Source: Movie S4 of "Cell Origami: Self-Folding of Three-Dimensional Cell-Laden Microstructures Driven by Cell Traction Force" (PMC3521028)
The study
The authors culture adherent cells across neighbouring micro-fabricated plates on glass and examine how cell traction force, the contractile pull of cells toward their own centres, acts on the plates once they are detached.

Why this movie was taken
It is one of several films testing different flat plate layouts; here the plates are pentagons. They are transparent parylene, 3-4 µm thick, coated with fibronectin, with no flexible joint between them. NIH/3T3 mouse fibroblasts are cultured on the plates and can bridge the gaps. The glass around the plates carries a polymer (MPC) that blocks cell adhesion, and a thin gelatin layer lies under the plates. A glass tip on a micromanipulator pushes plate edges to trigger detachment. Single-panel phase contrast time-lapse, with no fluorescent markers. The label reads 'speed: x5'; no clock is printed and the frame interval is not given. The scale bar has no printed value; it is probably 50 µm, as in the matching figure.

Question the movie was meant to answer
What happens to the arrangement and shape of the cell-covered plates during and after detachment from the glass?

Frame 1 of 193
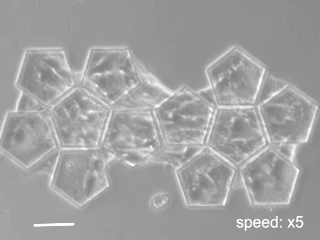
NIH/3T3 fibroblasts have spread over twelve pentagonal plates laid out as two six-plate flowers joined in the middle, the unfolded net of a dodecahedron. The cells grip the fibronectin coat, most likely through integrin-based adhesions, and in fibroblasts generally these adhesions are linked to actin bundles that myosin II keeps under tension. A cell anchored on two plates therefore pulls them toward each other, and with no built-in joint the cells themselves must serve as both hinge and motor. While the plates are stuck to the glass, that pull is balanced by the substrate; pushing plate edges loose with the glass tip will test what it does once the balance is lost.

For now the plates lie flat and separate, with narrow, regular gaps, so any traction is still held in check. Elongated cells and streaks cover most plates, and sheets of cells span the notches between neighbours, notably where the two flowers meet. Their free edges run taut and slightly concave from corner to corner, as expected of cells pulling between fixed anchors. The surrounding glass is almost bare apart from one rounded cell, consistent with the MPC blocking adhesion. Phase contrast cannot show force directly, so the tension is inferred from shape.

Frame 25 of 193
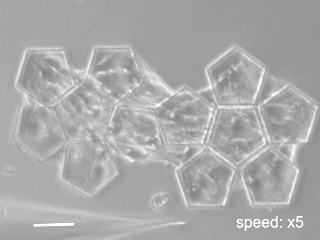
The fibroblasts are now drawing one flower of plates together as the glass tip breaks the plates' hold on the glass. The outer plate at the far end slips inward first and its gap with the central plate closes. The tip had shown briefly near this plate but is out of view at that moment, so a push cannot be excluded. The tip then presses on the outer plate itself, and the central plate, the upper plate and the plate toward the second flower shift with it, so this step is partly the push. They ease back slightly when the tip withdraws.

The plate below stays put until the tip arrives beside it, then jumps against the central plate, carrying its neighbours a little. Cell traction shows best between the pushes: the outer plate creeps inward after its push, and both outer plates keep creeping after the tip leaves the lower one, while the linking plate stays still. Such quick closure suits contraction of already tensed actomyosin better than cell migration.

One corner plate of this flower and the whole second flower hold still, presumably still stuck. The outer two freed plates look softer and slightly foreshortened, possibly the start of upward tilt, but no clear folding is visible yet.

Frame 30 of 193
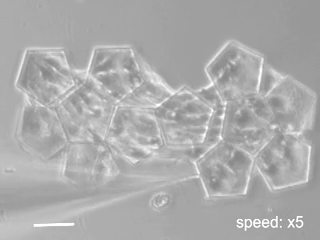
The second flower is now released from the glass under the tip's push, and the gaps between its plates close around the cells that bridge them. The lower plate beside the tip moves first, shutting its gap with the central plate. The central plate then slides in the push direction against its upper and far outer neighbours, which have not yet moved, so the push alone could close those two gaps. The far lower plate follows last, carried along and swinging up against the centre. Cell traction may help here, because its gap had first widened, but the tip is pressing throughout and the two cannot be separated.

The tip moves the group as a whole: the lower plate travels about a third of a plate width and the central plate about a fifth. The linking plate shifts only slightly, and cells spanning the widened gap beside it are drawn into strands. They do not visibly tear, showing that the cellular hinge is extensible and its adhesions hold on both sides.

The far outer plate's edges have softened, possibly an early tilt. The first flower's lower plate looks shorter too, but the tip's shaft blurs it.

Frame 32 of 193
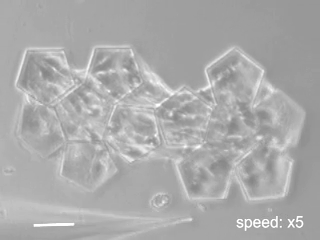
The fibroblasts bridging to the second flower have shortened again, reeling it back against the linking plate. The strands stretched across that gap first shrink to a narrow seam, then the seam closes completely. The linking plate barely moves, so it is probably still held by the glass while the freed flower does the travelling. Most of the return happens early, with the tip still at the lower plate's corner, so the tip could have helped. The final closure as the tip pulls clear fits cell tension better. Passive recoil of stretched cytoskeleton and active myosin contraction cannot be separated here.

The flower also turns slightly as it is drawn in, and its upper plate pivots about its outer corner, suggesting uneven pull through its cellular attachments. The central plate's borders are now hard to trace, which could mean overlap or tilt, but there is no clear folding.

With the tip's shaft gone, the first flower's lower plate shows nearly its full outline, so its earlier shortening was largely the shaft's blur.

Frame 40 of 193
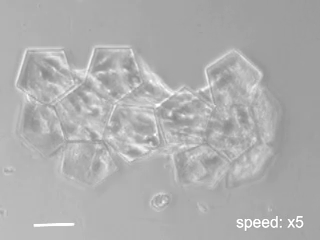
The fibroblasts are now folding the second flower, turning flat closure into three-dimensional bending. The far outer plate narrows to about half its width, and the two lower plates shorten toward the centre while their outer edges go out of focus, as expected of plates swinging up on their inner edges. The glass below leaves no room to fold down.

Once neighbouring plates abut, cells spanning the seam along the upper faces pull above the plates' mid-plane, so further shortening probably becomes a lifting torque. Most of the fold comes early, then slows. It continues after the tip has left, which is strong evidence that cell tension drives it, with fast release of prestress probably followed by slower contraction.

The central plate holds its place, and its lower and far borders become traceable as the base of the fold. The upper plate keeps crisp outer edges, so it is probably still stuck. In the first flower, the lower plate shortens only slightly, a possible early tilt.

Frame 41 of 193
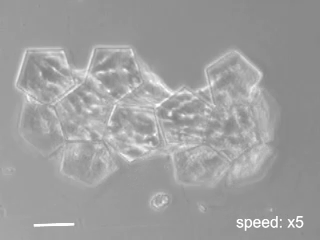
The fibroblasts hold the second flower in its partly folded state, with no clear further movement over this single frame step. The far outer plate and the two lower plates keep the same shortened outlines, while the central, linking and upper plates stay in place. The fold does not spring open although the tip is absent, so the bridging cells are probably still under tension that balances the plates' weight and any remaining grip on the glass. One step is too short to tell a stable balance from slow contraction.

The main difference is a probable refocus: streaks of cell material on the linking plate sharpen as the central plate's seams fade, so neither change should be read as contraction or seam closure. If focus has moved upward, this fits cells lying on the plates' upper faces, the position that would give their pull a lifting torque. The first flower's softer lower plates likewise cannot be taken as new tilt.

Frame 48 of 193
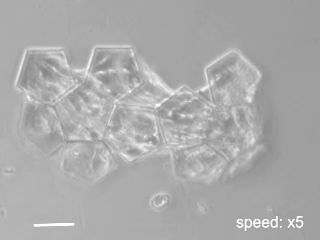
The fibroblasts keep folding the second flower without help from the tip, so frame 41 caught slow contraction in progress, not a stable balance. The far outer plate shrinks gradually to a narrow, blurred strip, and the far lower plate flattens toward its hinge seam, as expected of plates being drawn steeply upright. The neighbouring lower plate shortens only slightly. The central plate stays put as the base. Steady movement over this interval fits ongoing myosin-driven shortening better than recoil alone, though slow viscoelastic relaxation could contribute.

The upper plate barely moves and keeps crisp edges, so the glass probably still holds it. Cell material at its lower outer corner stands out more as the far outer plate withdraws, perhaps cells stretched or left behind there.

The first flower's two lower plates now shorten modestly while their inner seams hold, a stronger sign of tilt than before. A slight focus change could blur their outer edges but would not draw them inward.

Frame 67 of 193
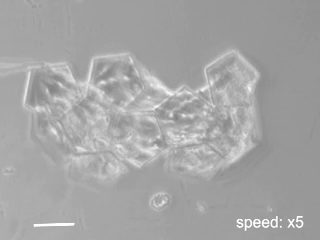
The fibroblasts first keep slowly folding both flowers. The second flower's far outer and far lower plates tighten into an upright rim, while the first flower's lower plate shortens slightly.

The glass tip then pushes on the first flower's corner plate, apparently breaking its last firm hold on the glass. The flower swings as a group about the seam beside the linking plate, toward its own lower plates. The corner plate travels furthest, about a quarter of a plate width, the central and upper plates less, and the plate next to the linking plate least. Only that inner plate and the outer ones drift slightly toward the second flower. The tip touches only the corner, so cell bridges carry the load across seams without visibly tearing and behave as a flexible joint at the linking plate, which barely moves and probably remains anchored.

The two lower plates shorten abruptly just as the central plate is driven toward them, so the push may account for much of it, with tensed cells perhaps lifting them more steeply. The central plate's upper seams fade while the linking plate's edges stay sharp, so this is a local change, perhaps overlap or lifting, not simple refocus. With the tip still pressing, traction's share of the jump cannot be separated.

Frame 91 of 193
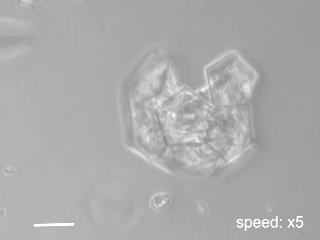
The fibroblasts have lifted the first flower off the glass and folded it up against the linking plate. The tip first drives the flower a little further round. Once it leaves the corner plate, the flower blurs and sweeps inward with the tip well clear, which shows that cell traction can drive the fold, as the jump at frame 67 could not.

The linking plate holds still with its seam sharp, so the glass probably still grips it and bridging cells along that seam act as a living hinge. Plates that lay side by side now form a raised, cup-like wall with a curved, defocused outer rim. Beside the linking plate the dark seams between neighbouring facets can be followed, while the higher plates overlap too much to trace. Late in the sweep, cell material from the raised plates begins to slide over the edge of the linking plate while the cells on that plate stay put. The fold has therefore probably gone past upright, so that part of the flower overhangs its neighbour.

The sweep slows smoothly, fitting release of prestress followed by continued myosin contraction or viscoelastic creep. The second flower's outer rim draws in only slightly. Its upper plate stays flat and crisp-edged, probably still stuck, leaving the shell open on that side.

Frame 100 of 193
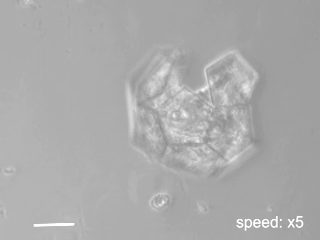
The fibroblasts keep tightening the first flower and draw its raised plates further over the linking plate, slowly and steadily, as the glass tip leaves the field altogether, so the pull is coming from the cells. The flower's outer rim creeps toward the linking plate while that plate's seam barely moves, meaning the flower is rotating about its cellular hinge, not sliding. In step with the rim, patches of cell material glide across the linking plate toward the second flower while the cells spread on the floor stay put. This is far too coordinated for migrating cells and probably marks raised plates closing over the floor like a lid.

The rim segment opposite the linking plate brightens into a narrow strip as the one below it fades, probably because different plates pass through edge-on orientations as they rise. The dark seams between neighbouring facets beside the linking plate sharpen further, suggesting that cells hold adjacent plates edge to edge, although a change in height relative to focus could add contrast. The slow pace fits continued myosin contraction or viscoelastic creep.

The second flower hardly changes: its upper plate stays flat and crisp, probably still held by the glass, and its notch stays open.

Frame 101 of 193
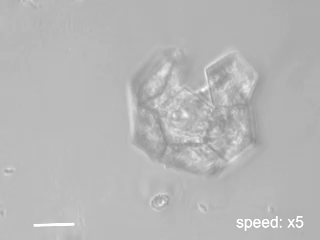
The fibroblasts hold both folded flowers in place over this single frame step. The seams around the linking plate, the notch beside the still-flat upper plate and the outline of the upright walls all keep their positions. With the glass tip gone, nothing springs open, so the bridging cells probably still carry tension. One step is too short to tell a settled balance from slow tightening like that seen up to frame 100.

The raised rim loses some of its halo and its lower border looks better defined, but loose particles on the bare glass change appearance too. A small focus shift is therefore the likelier cause, and the rim change should not be read as new folding. The dark seams between facets persist through that shift, which supports the view that neighbouring plates really do meet edge to edge there.

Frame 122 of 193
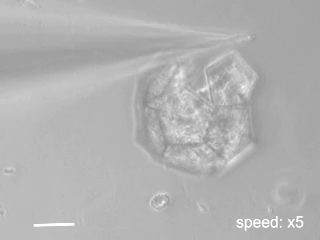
The fibroblasts are still tightening the first flower, so the hold at frame 101 was slow contraction and not a settled balance. Cell material carried by the raised plates keeps gliding over the linking plate, now across much of its width, while the floor's seams stay put. The raised plates are therefore probably still closing over the floor like a lid, and the floor's own cell streaks become hard to see through them. Beside the linking plate, the two facets opposite the second flower narrow steadily, as expected of plates turning more steeply about a cellular hinge, while the outer wall itself has almost stopped moving inward. Most of this happens while the tip is absent or distant, so cell tension must be driving it. Its gradual, slowing pace again fits continued myosin contraction or viscoelastic creep.

The tip's shaft later covers the top of this wall, so its apparent shortening there cannot be trusted.

The second flower's central plate holds its place and its lower rim strip sharpens, perhaps from a steeper plate or a focus change. Its upper plate keeps its flat, crisp outline, probably still gripped by the glass, and the notch remains open. The tip now sits just beyond that plate's outer corner, but no displacement shows that it has freed the plate.

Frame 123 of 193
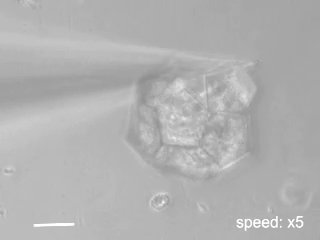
The cell-bound shell now moves as one body under the glass tip, showing that the fibroblasts have joined the plates into a mechanically continuous structure. The tip bears on the outer end of the second flower's upper plate, and that plate, the central plate and, for the first time clearly, the linking plate all shift and turn together, while the rounded cell on the glass stays put. The linking plate's hold on the glass, which I inferred from its stillness, has therefore at least partly given way.

Seams keep their pattern and none visibly tears, so cell bridges and their adhesions carry the load across the shell. The first flower's far wall widens as the second flower's lower rim strip narrows, which fits the shell rocking as a unit more than cells relaxing on one side and contracting on the other.

The upper plate looks shorter and loses its crisp outer edge, perhaps starting to tilt, but the tip partly covers it. With the tip pressing, this motion is no evidence of traction, and the notch remains open.

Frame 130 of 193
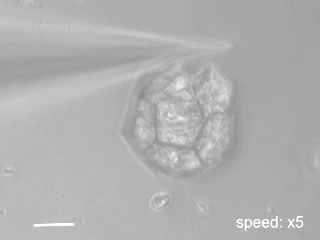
The fibroblasts' shell takes in the second flower's last flat plate while the tip pushes, so the flowers become a rounded, nearly closed body. The upper plate, whose crisp flat outline had marked it as probably stuck, foreshortens and pivots toward the linking plate. The wedge-shaped notch between them narrows to a slit, which opens only near the rim. The second flower's central plate also narrows across its width while its seam with the linking plate holds, as expected of a former base plate now tilting upright. The linking plate thus becomes the floor, with facets meeting around it at dark seams.

Most of this happens by about frame 126 with the tip bearing on the upper plate, so push and traction cannot be separated. At the same time the first flower's wall opens outward under the shaft, broadening its facets, then draws back in as the tip lifts. The upper plate does not reopen when the tip goes but edges a little further in. The wall's return fits tensed, elastic cell bridges, although the whole shell rolling back would look similar. Bright, irregular cell material stays spread across the upper plate, showing that cells remain attached through the bending.

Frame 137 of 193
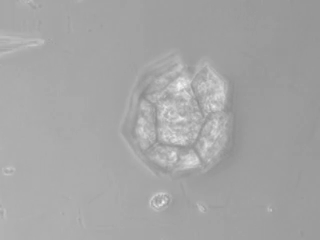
The fibroblasts keep the shell closed and draw its newest wall further in as the glass tip withdraws, a cleaner test of cell tension than frame 130, when the shaft still overlapped the shell. The second flower's upper and central plates move inward while the seams around the linking plate hold still, which fits rotation about cellular hinges better than rocking of the whole shell. Over half of the upper plate's movement comes in the first two frames, as the shaft clears. The rest follows at a steadily falling pace without stopping, so release of a mechanical constraint cannot be the whole story. Stored tension relaxing in viscoelastic cells, with myosin contraction adding to it, is more likely. The speed label disappears partway, so rates are uncertain.

The uncovered first-flower wall shows stacked, blurred edges, as expected of transparent plates standing steeply and seen through one another. The upper plate meets the linking plate at a thin seam, but a gap at the rim between it and that wall persists, so the shell is not fully sealed there.

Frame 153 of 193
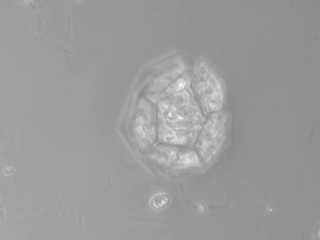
The fibroblasts keep drawing in the last-raised wall with the glass tip gone throughout, so cell tension, not the push, is now moving the upper plate. That plate narrows slightly and its rim corner leans toward the first flower's wall, reducing the gap between them without sealing it. Its seam with the linking plate holds, as expected of rotation about a cellular hinge. The creep is small and gradual, which fits slow myosin contraction or viscoelastic relaxation now that most stored tension has been spent.

The other seams around the linking plate barely change, so the shell is near a balance in which abutting plate edges probably resist further pull. The first flower's outer corner edges slightly outward, so a little whole-shell rocking may contribute to the upper plate's lean. Cell streaks on the linking plate look sharper, more likely from a small focus change than from cells reorganising. They still span the floor, so cells remain spread there after folding.

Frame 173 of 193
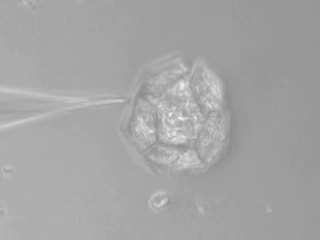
The fibroblasts hold the shell near its balance, with only the last-raised wall still creeping inward. The upper plate's rim corner leans slightly further toward the first flower's wall and the notch narrows without sealing, mostly before the glass tip returns. That fits residual myosin contraction or viscoelastic creep, although part of the shift may come from a focus change.

Focus probably moves upward early on, because the rounded cell on the glass blurs and the floor seams soften while the raised plates' upper edges and cell streaks sharpen. The softer seams are therefore no sign of cellular hinges loosening. The refocus instead supports a three-dimensional shell: streaks on the tilted central plate of the second flower now resolve, as expected of spread cells at a higher level than the floor.

The tip then reaches the first flower's outer wall, but neither wall nor shell visibly moves, so the response to pushing is not yet tested.

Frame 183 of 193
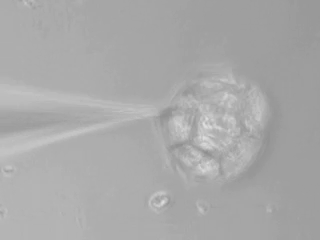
The fibroblasts have bound the plates into a free, self-supporting body, which the glass tip now pushes across the glass and tips over. Pressing on the first flower's outer wall moves the shell in steps, by about half a plate width in all, while the rounded cell stays put. When the tip eases back between pushes, the shell neither follows it nor springs back, so little adhesion to the glass probably remains.

The later pushes also turn the shell by roughly 15 to 20 degrees: the lower facets broaden as the linking plate shortens and the upper plate becomes narrow, nearly edge-on. Opposite changes on different sides fit whole-body rocking or rolling, not traction. The overall outline stays about as large and the main seams persist, so cell bridges, probably helped by abutting plate edges, hold the shell without visible tearing.

The shell blurs at the end while the rounded cell on the glass looks the same, so the shell has probably tipped or lifted out of focus, or moved during the exposure. The rim notch can no longer be followed clearly, so its closure cannot be claimed.

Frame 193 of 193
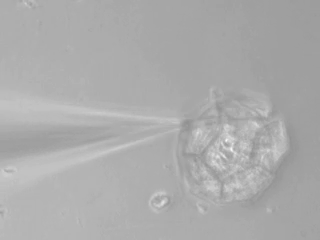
The fibroblasts hold their plates as one rounded shell that survives further turning, with a pentagonal facet now ringed by five neighbours, as in half a dodecahedron. The tip first spins the shell about 30 degrees in a single frame step, carrying the rim notch round with it. The facets keep their order and come into clear view as the shell settles. When the tip lifts clear, the shell neither opens nor springs back, which supports its being a free body with little glass adhesion left.

The tip then presses the side of the shell, which slides nearly half a plate width past the stationary rounded cell with little further turning. Its upper edge blurs, perhaps from tilt, while the main seams persist. This is whole-body motion, not new folding by traction. Cell bridges, probably with abutting plate edges, carry the load without visible tearing, and cell material still covers the facets.

An open wedge between the upper facet and its neighbour, probably the notch I lost at frame 183, shows that closure is incomplete. A small bump at the rim may be a rounding cell or a plate corner. Hidden facets cannot be checked, so a complete dodecahedron is not proven.

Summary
NIH/3T3 fibroblasts bridging fibronectin-coated plates act as both hinge and motor. Their traction, in fibroblasts generally generated by actomyosin and passed through integrin adhesions, is balanced by the glass until plates detach. No clock or frame interval is given, so times are frame numbers.

At frame 1, twelve pentagons lie flat in two joined flowers. By frames 25-32, plates loosened and shifted by the tip close their gaps, and stretched cell bridges reel the second flower back. By frames 40-48, cells fold its freed plates upward, continuing without the tip. From frame 65 the tip swings the first flower about the linking plate; once the tip lets go at frame 71, cells sweep the flower up into a rounded wall and, by frame 122, probably partly over the linking plate like a lid. The second flower's last flat plate tilts by frame 130, though the tip was pressing, and then creeps inward to frame 173. By frames 183-193, the tip pushes and spins a nearly closed shell as one body. Quick movement after release that slows smoothly suggests stored tension, with continuing contraction or viscoelastic relaxation.

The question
The plates change from a flat, gapped net into a nearly closed, rounded shell. Individual plates appear to tilt rather than shrink: their outlines foreshorten while inner seams hold. Detachment is sequential, and plates still gripped by glass stay flat (frames 1, 41, 100). Folding without the tip touching (frames 35-64, 71-110, 137-153) supports cell traction as the driver; several of the sudden jumps (frames 11, 28-30, 65-69, 123-126) happen under the tip and do not.

The movie answers the change in arrangement clearly, but the final shape only partly. Frames 137 and 193 show a central facet ringed by neighbours, as in a dodecahedron, yet a wedge remains open and hidden facets cannot be checked. In later work, similar twelve-plate nets bridged by 3T3 cells were reported to fold into dodecahedra within 2 min of enzymatic release (PMC5852161). Height and force are not measured here, and no cell-free or contraction-blocked control is shown.

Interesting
1. Folding starts fast and slows (frames 32-64 and 71-122). Prestress may be released first, followed by myosin contraction, but the slowing is smooth, so one viscoelastic process could also explain it. I am confident of the slowing, less so of the cause. Blebbistatin or a ROCK inhibitor, added before or just after release, with timed imaging, could help separate them, bearing in mind that myosin affects the viscous drag of stress fibres as well as their pull (PMC4559901).

2. Cell bridges stretch into strands and shorten again without visible tearing (frames 30-32), suggesting extensible cytoskeleton and strong adhesions. I am fairly sure of the stretch, but small ruptures would be invisible. Actin and paxillin reporters, with a calibrated force probe, would test this.

3. The last wedge narrows but stays unsealed (frames 130-193). Its facing edges came from separate parts of the net, so probably no cells spanned them to pull them shut. Late release or plate collision could also explain it. I am moderately sure of the gap, unsure of the cause. Confocal imaging over hours could reveal whether new bridges form and seal it.

